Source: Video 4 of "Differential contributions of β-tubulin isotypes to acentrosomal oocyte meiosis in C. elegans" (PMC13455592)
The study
C. elegans oocytes build their meiotic spindles without centrosomes. The germline makes two β-tubulin isotypes, TBB-1 and TBB-2. The authors compare worms with both isotypes to worms engineered to make only one, using fixed and live imaging, and ask whether isotype composition matters for the spindle and for chromosome separation.

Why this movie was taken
It is the control, with both isotypes present, for comparison with matching movies of TBB-2-only and TBB-1-only oocytes. The oocyte is filmed inside an immobilised, anaesthetised adult hermaphrodite at 20 °C on a spinning disk confocal; filming of oocytes was set up before ovulation. Green is GFP::TBA-2 (α-tubulin, marks microtubules); magenta is mCherry::H2B (histone, marks chromosomes). Single panel. Each frame is a maximum projection of a z-stack with 2 µm steps, taken every 12 s; 158 frames, so about 31 min if every time point is kept. No clock is printed. Scale bar 5 µm. Other labelled objects around the oocyte are not identified in the paper.

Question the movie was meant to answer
How are microtubules and chromosomes arranged in a control oocyte during meiosis, and how does this change over time?

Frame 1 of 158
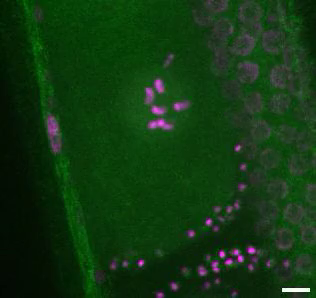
This is a *C. elegans* oocyte entering its first meiotic division. Its six bivalents, each a pair of homologs held together by a crossover, must be captured by a spindle built without centrosomes. In other work on this oocyte, microtubules form around the chromosomes as the nuclear envelope breaks down, are sorted into poles, and then the spindle shortens, rotates and separates the homologs. Half of them go into a polar body, and meiosis II then separates sister chromatids. The α-tubulin and histone reporters follow this with both β-tubulins present, giving the baseline for the single-isotype worms.

The oocyte has not yet built a spindle. Its compact, rod-like bivalents lie scattered over about 9 µm; the lowest two overlap in projection, which makes six. A fainter, isolated body lies a few micrometres beyond them, outside the tubulin haze, so it is probably not a bivalent but a sperm or other nucleus at another depth. Tubulin forms only a faint, fibre-free haze around the bivalents, slightly above the cytoplasm. This is probably soluble tubulin, which in other work concentrates in the nuclear volume as the envelope breaks down (PMC11042349), though no envelope marker confirms it here.

The small condensed nuclei along and beyond one end of the oocyte are probably sperm, which would suggest ovulation is still ahead. The larger round nuclei alongside are probably distal germ cells, and the elongated nucleus in the tubulin-rich strip a somatic cell.

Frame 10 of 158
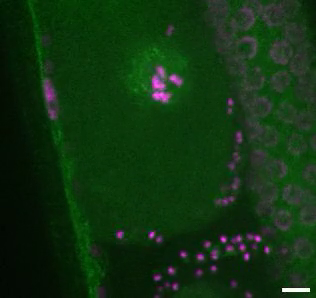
The oocyte is turning tubulin that had gathered in the nuclear region into its first visible microtubules. The smooth haze brightens gradually, then over the last few time points breaks into specks and short threads, clearest around its rim. This looks like the cage stage described in other work on this oocyte, when microtubules first assemble just inside the collapsing nuclear envelope (PMC7328010). Without centrosomes there is no focal source for them, and no poles have formed.

The bivalents reshuffle and tumble throughout, then draw closer together, from about 9 to just under 7 µm along their longest spread, off-centre toward the spermatheca side. Loss of nuclear confinement, early microtubule forces or movement of the gonad could each contribute; the whole tissue shifts too, which probably explains the momentary streaking of chromosomes. The faint isolated body stays outside the tubulin zone throughout and does not join them.

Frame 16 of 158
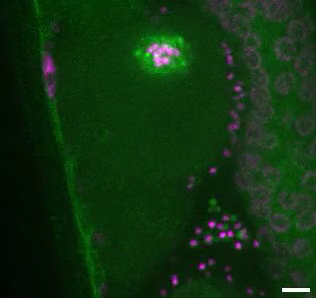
The oocyte is polymerising microtubules quickly, and they now enclose all the bivalents in a dense cage. Tubulin first strengthens as a fibrous shell, then brightens throughout the chromosome region as the enclosed area shrinks from about 11 × 10 to 10 × 7 µm. The bivalents become more central, string out briefly as the cage lengthens, then bunch to about 6 µm. In other work, motor sorting of microtubule minus ends outward follows this stage. The bright knots on the rim could be that beginning, but they change between time points and define no bipolar axis.

Ovulation is probably under way. The leading end narrows and pushes into the dark space toward the spermatheca, while sperm along the flank end up farther back, as expected if the spermatheca is being drawn over the oocyte. The cage's swings in shape coincide with this, so squeezing or rotation may explain them as well as spindle forces.

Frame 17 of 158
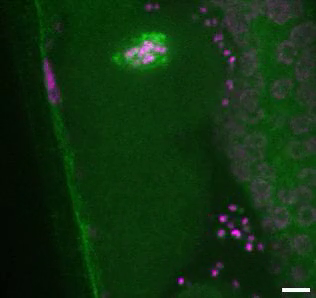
Ovulation is now probably carrying the oocyte into the spermatheca quickly. In a single time point the row of sperm along the flank slides about 9 µm farther back along the oocyte, while the neighbouring germ cells move much less, and the dark space widens between the oocyte's leading flank and the germline. This strengthens the earlier reading that the spermatheca is being drawn over the oocyte, although individual sperm cannot be followed with certainty across so large a step.

The microtubule cage is carried about 3 µm toward the opposite side and deforms without clearly shrinking. Its tubulin gathers along one flank, and one end tapers to a bright point. The bivalents loosen from their bunch to about 7.5 µm, so the tight grouping was not a lasting congression. Shear from ovulation or a tumbling, flattened cage seen in projection could explain this as well as microtubule sorting. The bright point has no matching partner opposite, so the spindle is not yet bipolar.

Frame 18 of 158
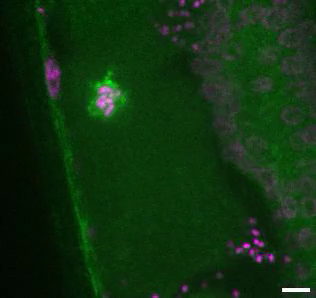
Ovulation is probably now at its fastest, sweeping the oocyte's contents forward. In one time point the cage and bivalents travel together about 10 µm, toward the presumed leading end and the tubulin-rich strip, while the somatic nucleus in that strip barely moves. The flank sperm end up farther back as the oocyte passes, which fits the spermatheca being drawn over it. At almost 1 µm/s, this is probably bulk movement of the oocyte and its cytoplasm rather than spindle migration by motors.

The cage survives the displacement and looks rounder, with a body about 7 µm across, and the bivalents regroup within about 5 µm. Tubulin concentrates in several places around them, including a narrow projection extending about 2 µm. This could be the earlier pointed tip after tumbling, a nascent pole, or microtubules trailing in the flow. The several concentrations could be a multipolar intermediate, known from other work, but tumbling in projection can mimic one. No bipolar axis has formed.

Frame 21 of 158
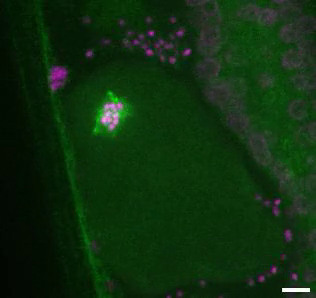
Ovulation is probably finishing, with the spermatheca closing behind the oocyte. The cytoplasm that ran on past the cage now ends at a dark gap that appears within one time point, then rounds into a dome as sperm spread across it. Sperm now lie around both ends, as expected for an oocyte held in the spermatheca. The nearby somatic nucleus shortens from about 7 to 4.5 µm, perhaps as its cell contracts at the neck. If so, the cage sits nearest the trailing end, usual for this oocyte in other work.

The cage moves about 3 µm, mostly in the first time point, then nearly settles. The bivalents keep much the same arrangement within about 5 µm, so tumbling is now a weaker explanation for the changing tubulin outline. The microtubules are probably being sorted locally: one tip retracts and re-forms, and another sharpens about 7–8 µm away. With a further bulge on the flank, this favours a multipolar intermediate; no stable bipolar axis exists yet.

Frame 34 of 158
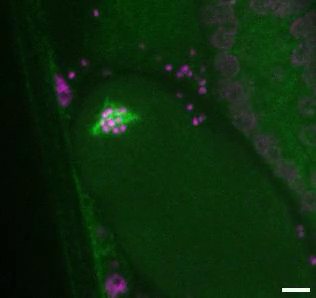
The oocyte's spindle is probably coalescing from a multipolar intermediate toward two poles. At least three tubulin-rich tips persist over several time points while the bivalents stay nearby, which strengthens the earlier multipolar reading. The flank bulge sharpens into a point opposite the existing lower tip, and the third tip extends into a spike, then shortens to a thin remnant. Meanwhile microtubules concentrate into a bright band about 9 µm long between the other two tips. In other work, motors bundle microtubules and merge extra poles. Here the third tip could instead be merging, shrinking or tilting out of view.

The bivalents show distinct lobes, flank the band on both sides and remain within about 5 µm. They have not formed a clear metaphase plate, and no homologs separate.

The oocyte tapers at its trailing end as its leading end leaves the field, probably reshaped by the spermatheca. The neck-side somatic nucleus lengthens again to about 6 µm, perhaps as its cell relaxes. The spindle moves only about 1 µm, remaining near the trailing end.

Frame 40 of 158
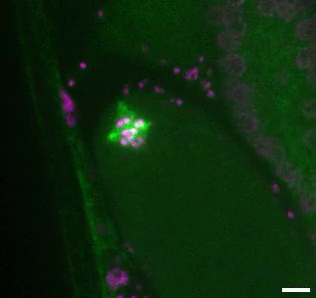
The oocyte now has a sturdy three-cornered spindle rather than a nearly bipolar one. Microtubules thicken and brighten along the band between the two opposed tips, which draw in slightly from about 9 to 8 µm, and the lower tip condenses into a bright focus, as expected if motors are focusing minus ends there. The third tip, though, regrows into a dense cone reaching over 3 µm beyond the bivalents. That corrects the earlier suggestion that it was being lost: the thin remnant was temporary shrinkage or tilt.

The bivalents shift in groups around the band but stay within about 5 µm, with no plate and no homolog separation.

The spermatheca is probably beginning to squeeze the oocyte onward. The trailing edge recedes, mostly in the last time point, carrying the spindle about 2 µm relative to the germline. Meanwhile sperm move steadily back along the flanks and across the trailing end, roughly 5–6 µm in 36 s there. Displacement by the advancing oocyte or active crawling could each explain this.

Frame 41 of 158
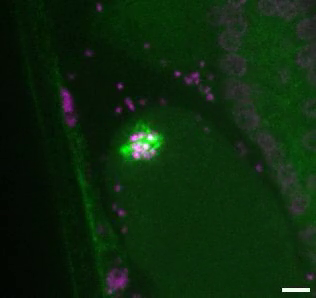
The oocyte is probably being pushed on toward the uterus by the contracting spermatheca, which strengthens the exit reading. Its trailing margin recedes by about 2–3 µm, and its flanks draw inward as the dark space beside the germline widens. The spindle travels about 3 µm the same way in 12 s, while the somatic nucleus near the neck stays put and the germ cells barely shift. The bivalents keep their relative arrangement, so this is probably transport with the whole cell rather than motor-driven spindle migration. Several sperm now lie along the flank beside the tubulin-rich strip, perhaps swept or crawling into the space that opened.

The spindle remains three-cornered. Its third tip shortens slightly, to about 2.5 µm beyond the bivalents, and splays into loose fibres, while the other two ends stay dense, about 8 µm apart. This could be the start of pole merging, but one time point of tilt or squeezing would look the same. No homologs separate.

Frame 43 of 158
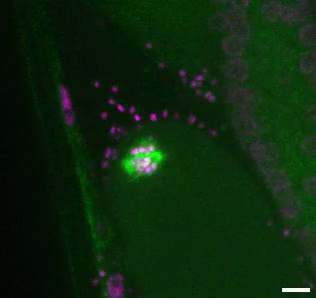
The spermatheca is probably still pushing the oocyte toward the uterus, but at about half the previous speed. The spindle travels about 1.5 µm in each 12 s step and the trailing margin recedes with it, while the nearby somatic nucleus hardly moves and the germ cells shift only about 1 µm. Sperm slip back along both flanks and spread into an arc behind the trailing end. Those near the germline stay clustered, so the moving sperm are probably displaced by the passing oocyte or crawling in the spermathecal lumen.

The spindle is becoming more elongated along the band between its two dense ends, still about 8 µm apart. Its third tip fades into a short, diffuse cap reaching just over 1 µm beyond the bivalents. This continues the splaying and favours pole merging or loss, though this tip has regrown before and tilt remains possible. The bivalents sit more clearly on either side of the band, an upper row and a larger lower group. These flanked the band earlier, so this is probably not homolog separation.

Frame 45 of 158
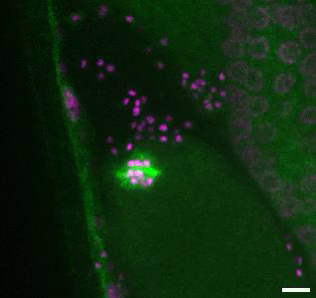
The spindle is still three-cornered but is ordering its chromosomes along the main microtubule band. The bivalents settle into about three roughly parallel rows running with the band, and the lower group now resolves into separate lobes. This probably means lateral microtubule bundles are aligning them lengthwise between the two dense ends, which stay about 8 µm apart, although rotation of the spindle could also make the rows easier to see. The rows are still within about 5 µm, so the gap between them is not anaphase. The third tip persists as a loose, fibrous cap reaching just under 2 µm, so its merging or loss is not complete.

The spermatheca's push is probably easing. The spindle moves about 2 µm, then less than 1 µm, still with the trailing margin. Many more sperm now show in the lumen behind the oocyte, scattered well away from the earlier arc. The neighbouring germ nuclei sharpen into rings at the same time, so a different depth is being imaged, and much of this scatter may be sperm coming into view; crawling or displacement could add to it but cannot be read from their number or spread here.

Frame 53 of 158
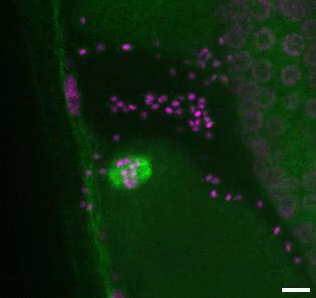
The oocyte has resolved its three-cornered spindle into a broad, apparently bipolar one. Within about 24–36 s of the last note the bright band between the bivalents breaks up, the pointed ends blunt, and the third tip disappears into the outline. It does not regrow, which supports pole merging, though tilt may contribute. Microtubules then form two broad masses, denser on the germline-facing side, in a spindle just under 8 µm long and 6 µm wide.

The bivalents now form a rough crosswise band between these masses, narrower below than above, probably an imperfect metaphase plate. Their paired lobes remain close, so separation of homologs is not evident. The spindle tilts only slightly and lies roughly parallel to the trailing cortex, so the perpendicular rotation known from other work has not clearly begun.

Oocyte transit has nearly stopped, with the spindle drifting only about 1.5 µm. Sperm no longer show against the trailing margin and instead form a stable arc farther back, probably marking the spermathecal lumen, while others string out along the oocyte's flank. Because the sharper germ nuclei show that the imaged depth had already changed, sperm at the margin may simply lie outside the stack.

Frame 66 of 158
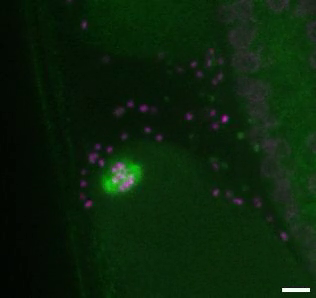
The oocyte has probably reached metaphase I, with its bivalents turned along the spindle axis so that each pair of homologs can face opposite poles. The uneven crosswise band resolves within about 48 s into about three roughly parallel rows of paired lobes, with tubulin visible between them. The rows become less distinct later but can still be made out as the spindle tilts, which favours real alignment over a passing projection. In other work, lateral microtubule bundles run along the bivalents this way, rather than ending on them as at mitotic kinetochores. The lobes stay paired, so homologs have not visibly separated.

The spindle remains bipolar at about 8 µm, with tubulin dense at both ends, so pre-anaphase shortening is not evident. Its axis tilts gradually by only about 10°, close to the slope of the curved cortex beside it. The spindle is therefore still roughly parallel to that cortex, not turning perpendicular to it.

Transit has stalled. The somatic nucleus and many sperm vanish together within one time point, while other sperm appear along the trailing margin and germ nuclei blur, probably because the focal range was reset. The spindle is still two-ended with no third tip at this depth, so its bipolar form was not a product of focus. After that the remaining sperm shift little.

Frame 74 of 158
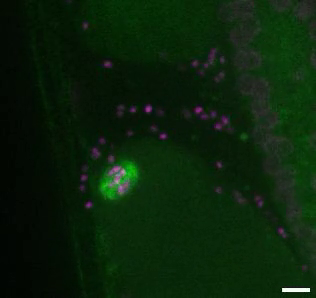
The oocyte is holding its metaphase I spindle at constant length while turning it slowly. The spindle stays about 8 µm long and about 6 µm wide, so the shortening that precedes anaphase in other work has not visibly begun. Its axis tilts another 10–15° or so over 96 s, mostly in the second half and in the same sense as before, while its centre drifts by less than 1 µm. The rows of bivalents turn with it, which suggests the spindle pivots as one unit. It still lies closer to parallel than perpendicular to the curved cortex beside it. This could be passive realignment by cytoplasmic drift or cortical attachment, or the slow start of the perpendicular turn; the movie cannot yet tell these apart.

The bivalents keep their paired lobes in about three rows within 5 µm, though the middle row blurs as the view changes; homologs have not separated. Tubulin at the poles looks slightly less concentrated, but focus could explain that.

The oocyte's trailing margin stays put, so transit remains stalled. Several sperm appear or fade together at the last time point, probably another focal shift.

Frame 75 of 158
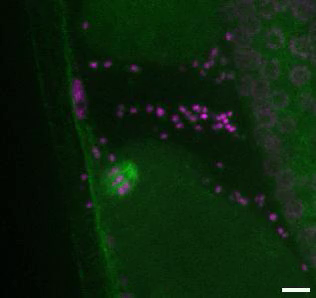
The oocyte is probably still holding metaphase I, and most of this 12 s change comes from imaging a different depth. Many sperm, the neck-side somatic nucleus, its tubulin-rich strip and the ring-shaped germ nuclei all reappear at once, while sperm visible in both frames stay in place. This supports the earlier reading that those structures had left the focal range and not the tissue.

The spindle's germline-facing pole stays bright and fibrous in the same place, but the opposite pole fades to a haze. Such one-sided microtubule loss is unlikely to be depolymerisation. More likely the spindle slopes in depth and that pole now lies largely outside the stack, so its projected length of just under 8 µm may underestimate the true one.

About three bivalents now stand out, their lobes paired along the axis, with tubulin running between them. The others are probably at another depth, as expected if six bivalents are spread around the spindle axis. No homologs have visibly separated.

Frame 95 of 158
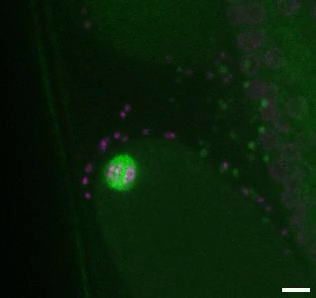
The oocyte has probably begun the spindle shortening and rounding that, in other work, accompany anaphase I onset. Both poles are sharp again once the focal depth changes, which confirms that the far pole had only left the stack. From then the spindle shortens gradually from about 8 to just under 7 µm while staying about 6 µm wide, and its microtubules form a compact, nearly round body with blunt ends. Some of this could be one pole tipping away in depth.

The spindle also moves nearly 2 µm toward the trailing cortex, mostly late in the interval, while the surrounding sperm hold still, so it is moving within the oocyte. Its axis keeps turning in the same sense as before, by about another 30–35°, most of it in the first minute or so, and the bivalent rows turn with it. One pole now points toward the trailing margin, and the spindle lies obliquely to the nearest cortex instead of along it. This is probably an early part of the perpendicular rotation, although slow pivoting with the cytoplasm could contribute.

The bivalents remain in about three to four lengthwise rows with bright microtubules between them. The gaps separate neighbouring bivalents; homologs have not visibly parted.

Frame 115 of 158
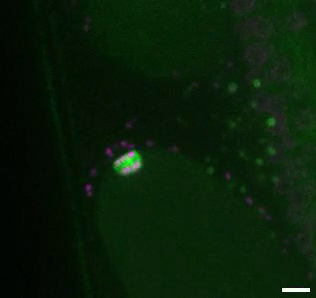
The oocyte has entered anaphase I, with its homologs separating along a short spindle now nearly perpendicular to the trailing cortex. Shortening comes first: over about 2.5 min the spindle shrinks along its pole axis from just under 7 to just over 4 µm, while its width falls only from about 6 to 5 µm, and the lengthwise bivalent rows keep turning the same way, by another 40° or so, until they point toward that cortex. Tilt in depth may add to this. The spindle's centre also closes on the cortex by roughly 1.5–2 µm, supporting the earlier suggestion of early rotation. In other work, APC activation triggers these steps and dynein brings one pole to the cortex.

Separation follows within about 48 s. The rows give way to two chromosome sets parallel to the cortex, about 2 µm apart. The spindle outline barely turns meanwhile, which argues against rotation of the old rows. Tubulin thins at the poles and concentrates between the sets, where microtubules probably help push them apart. The outer set lies just beneath the cortex, placed for the polar body, but none has formed.

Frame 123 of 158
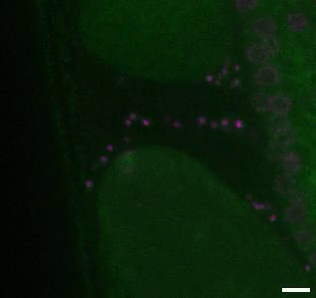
The oocyte is carrying anaphase I forward, driving its homolog sets farther apart as microtubules concentrate between them. Over about 84 s, the separation grows steadily from about 2 to nearly 3 µm, confirming that the earlier two rows were separating homologs. Each set's lobes merge into a smoother bar, and the sets shorten as the spindle narrows from about 5 to 4 µm across.

Tubulin disappears from the outer faces of the sets and fills the gap, leaving little microtubule signal at the poles to pull on chromosomes. This fits other work in which microtubules between the sets elongate or slide to push them apart, though the movie shows no individual microtubules. The outer set remains against the trailing cortex; no polar body has formed.

The abrupt fading of the spindle at the last time point coincides with different sperm and germ nuclei appearing, so it is almost certainly a focal change, not disassembly. Two faint chromosome glows remain about 3 µm apart.

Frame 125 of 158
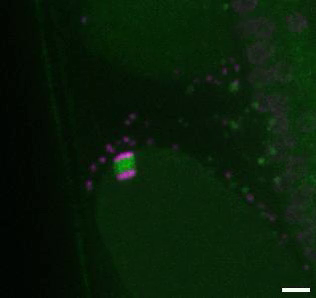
The oocyte is still in anaphase I, pushing its homolog sets apart with a dense array of microtubules between them. The spindle returns at full strength as soon as the focal depth is restored, confirming that its fading was not disassembly. The sets are about 3 µm apart when they reappear and roughly 3.3 µm apart 12 s later. That small gain continues the earlier trend, though depth tilt could account for some of it.

Tubulin fills the gap across almost the full 3.5–4 µm width of the chromosome bars, with almost none beyond their outer faces. This keeps pushing from between the sets as the likeliest mechanism; in other work, such central-spindle microtubules lengthen as anaphase proceeds. Its brighter signal at the last time point may be focus, not added polymer.

Both sets are now smooth, parallel bars. The outer one curves along the trailing cortex, positioned for expulsion, but the cortex neither bulges nor pinches, so polar body formation is not visible yet.

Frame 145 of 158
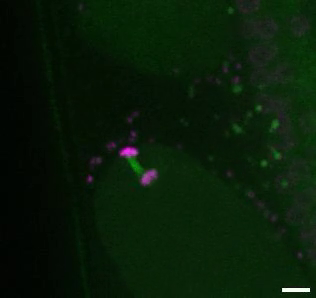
The oocyte is in late anaphase I, pushing its homolog sets apart as the microtubules between them narrow into a slender bridge. The separation slows at first, from about 3.4 to 4.0 µm over about 2 min, then speeds up to reach almost 6 µm over the next 2 min. The microtubule array stays about 3 µm wide at its middle during the first minute or so, then narrows to about 1.6 µm as separation speeds up, and to 1.3 µm by the end. With almost no tubulin beyond the outer faces, the faster separation strengthens the case for pushing from between the sets. In other work, the microtubule array between the homologs drives this elongation by pushing (PMC5684144), through sliding, growth or both.

The outer set stays at the cortex and condenses from a bar into a compact mass, while the inner set moves about 4 µm, mostly sideways. Late in the interval the bridge slants more steeply and meets the outer set obliquely. A constricting polar body ring could explain this narrowing and anchoring, since in other work it ingresses past the outer set and closes between the two (PMC7571700); bundling and microtubule loss could also narrow the bridge. Without a membrane or ring marker, and with no distinct bud visible, extrusion of the outer set is probable but unconfirmed.

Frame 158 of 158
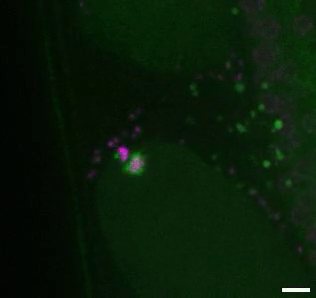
The oocyte is finishing anaphase I and probably beginning its meiosis II spindle around the chromosomes it keeps. At first the bridge thins and bows, and the inner set swings so that the bridge meets it near one end, as the sets draw in from almost 6 to just over 5 µm. Then, within about 24 s, the bridge shrinks to a bright patch on the outer set and the sets close to about 2 µm, later settling at about 3 µm apart. The inner set makes most of this move, back toward the cortex, and the nearby sperm stay put, so a focal change is unlikely. Losing a microtubule strut would allow such recoil, which fits pushing from between the sets, but a closing polar body ring or cortical contraction could also draw or push the sets together, and tilt in depth could exaggerate it.

Tubulin reappears around the inner set as the bridge is lost. The chromosome bar loosens into an arc of lobes, enclosed by the end in a fuzzy microtubule shell about 4 µm across, with no clear poles. In other work, meiosis II spindles likewise assemble around chromosomes without centrosomes.

The outer set stays compact at the oocyte margin, with only the small tubulin patch, and is probably the first polar body, though no membrane marker confirms it. The movie ends before sister chromatids separate.

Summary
(Times assume 12 s per frame from frame 1.) The oocyte assembles its spindle around its chromosomes, without centrosomes. Microtubules replace a faint tubulin haze by about 1:50 and cage the bivalents by 3:00, as probable ovulation sweeps the oocyte into the spermatheca. Several tips emerge around 4:00, and a three-cornered spindle persists until about 9:00, probably sorted by motors. By 10:30 it is apparently bipolar, and by 13:00 the bivalents lie lengthwise in rows. The spindle holds at about 8 µm for several minutes, has shortened to just under 7 µm by 18:50, and then shrinks to about 4 µm. Between about 10:30 and 22:10 its axis turns in one sense by roughly 100° in projection, from along the cortex to nearly perpendicular, and homologs are separating by 22:50. Microtubules concentrate between the sets, which reach almost 6 µm apart by 28:50 as this array narrows to a bridge. The bridge is then lost. By 31:24 the outer set is probably a polar body, while new microtubules surround the inner set, probably starting the meiosis II spindle.

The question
The movie answers this clearly for meiosis I and only partly for meiosis as a whole. Microtubules first enclose the bivalents (frames 10–16), form several tips (21–45), then become bipolar with lengthwise rows between bivalents (53–95). In anaphase they leave the outer chromosome faces and fill the gap between homolog sets (115–145). Frame 158 shows only a shell around the retained set, so metaphase and anaphase II are missing. Polar body formation is inferred without a membrane marker. Depth changes and projection limit spindle lengths and angles, especially around frames 75 and 123, and they make sperm movements unreliable around frames 44–57. One oocyte cannot give control variability or show what isotype composition does.

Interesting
1. A third spindle tip shrinks, regrows and then disappears (frames 34–53) while the oocyte is probably being squeezed. Pole merging may be reversible, or deformation may disturb it. I am moderately confident that the tip is real, less so about the cause. Test with isotropic 3D imaging and a pole marker, in utero and in isolated oocytes.

2. Homolog separation slows for about 2 min (3.4 to 4.0 µm), then more than doubles its pace as the microtubule array narrows (frames 125–145). In other work, a true plateau between anaphase A and B appears after loss of the microtubule regulator ZYG-8 (PMC10775986), so slowing in a control could mark a handover between two mechanisms, or resistance at the cortex. Confidence is moderate, because tilt could hide movement. Test by tracking more oocytes in 3D, with photobleached marks to separate sliding from growth.

3. The sets close from about 5 to 2 µm within 24 s as the bridge disappears (frames 149–151). The bridge may have been a compressed strut, or polar body closure may have pushed the sets together. The matching TBB-2-only movie shows a similar bowed bridge and approach of the sets, so this is probably not peculiar to this oocyte. I am confident they approach in projection, less so of recoil. Test by laser-cutting the bridge and imaging membrane and contractile ring markers.

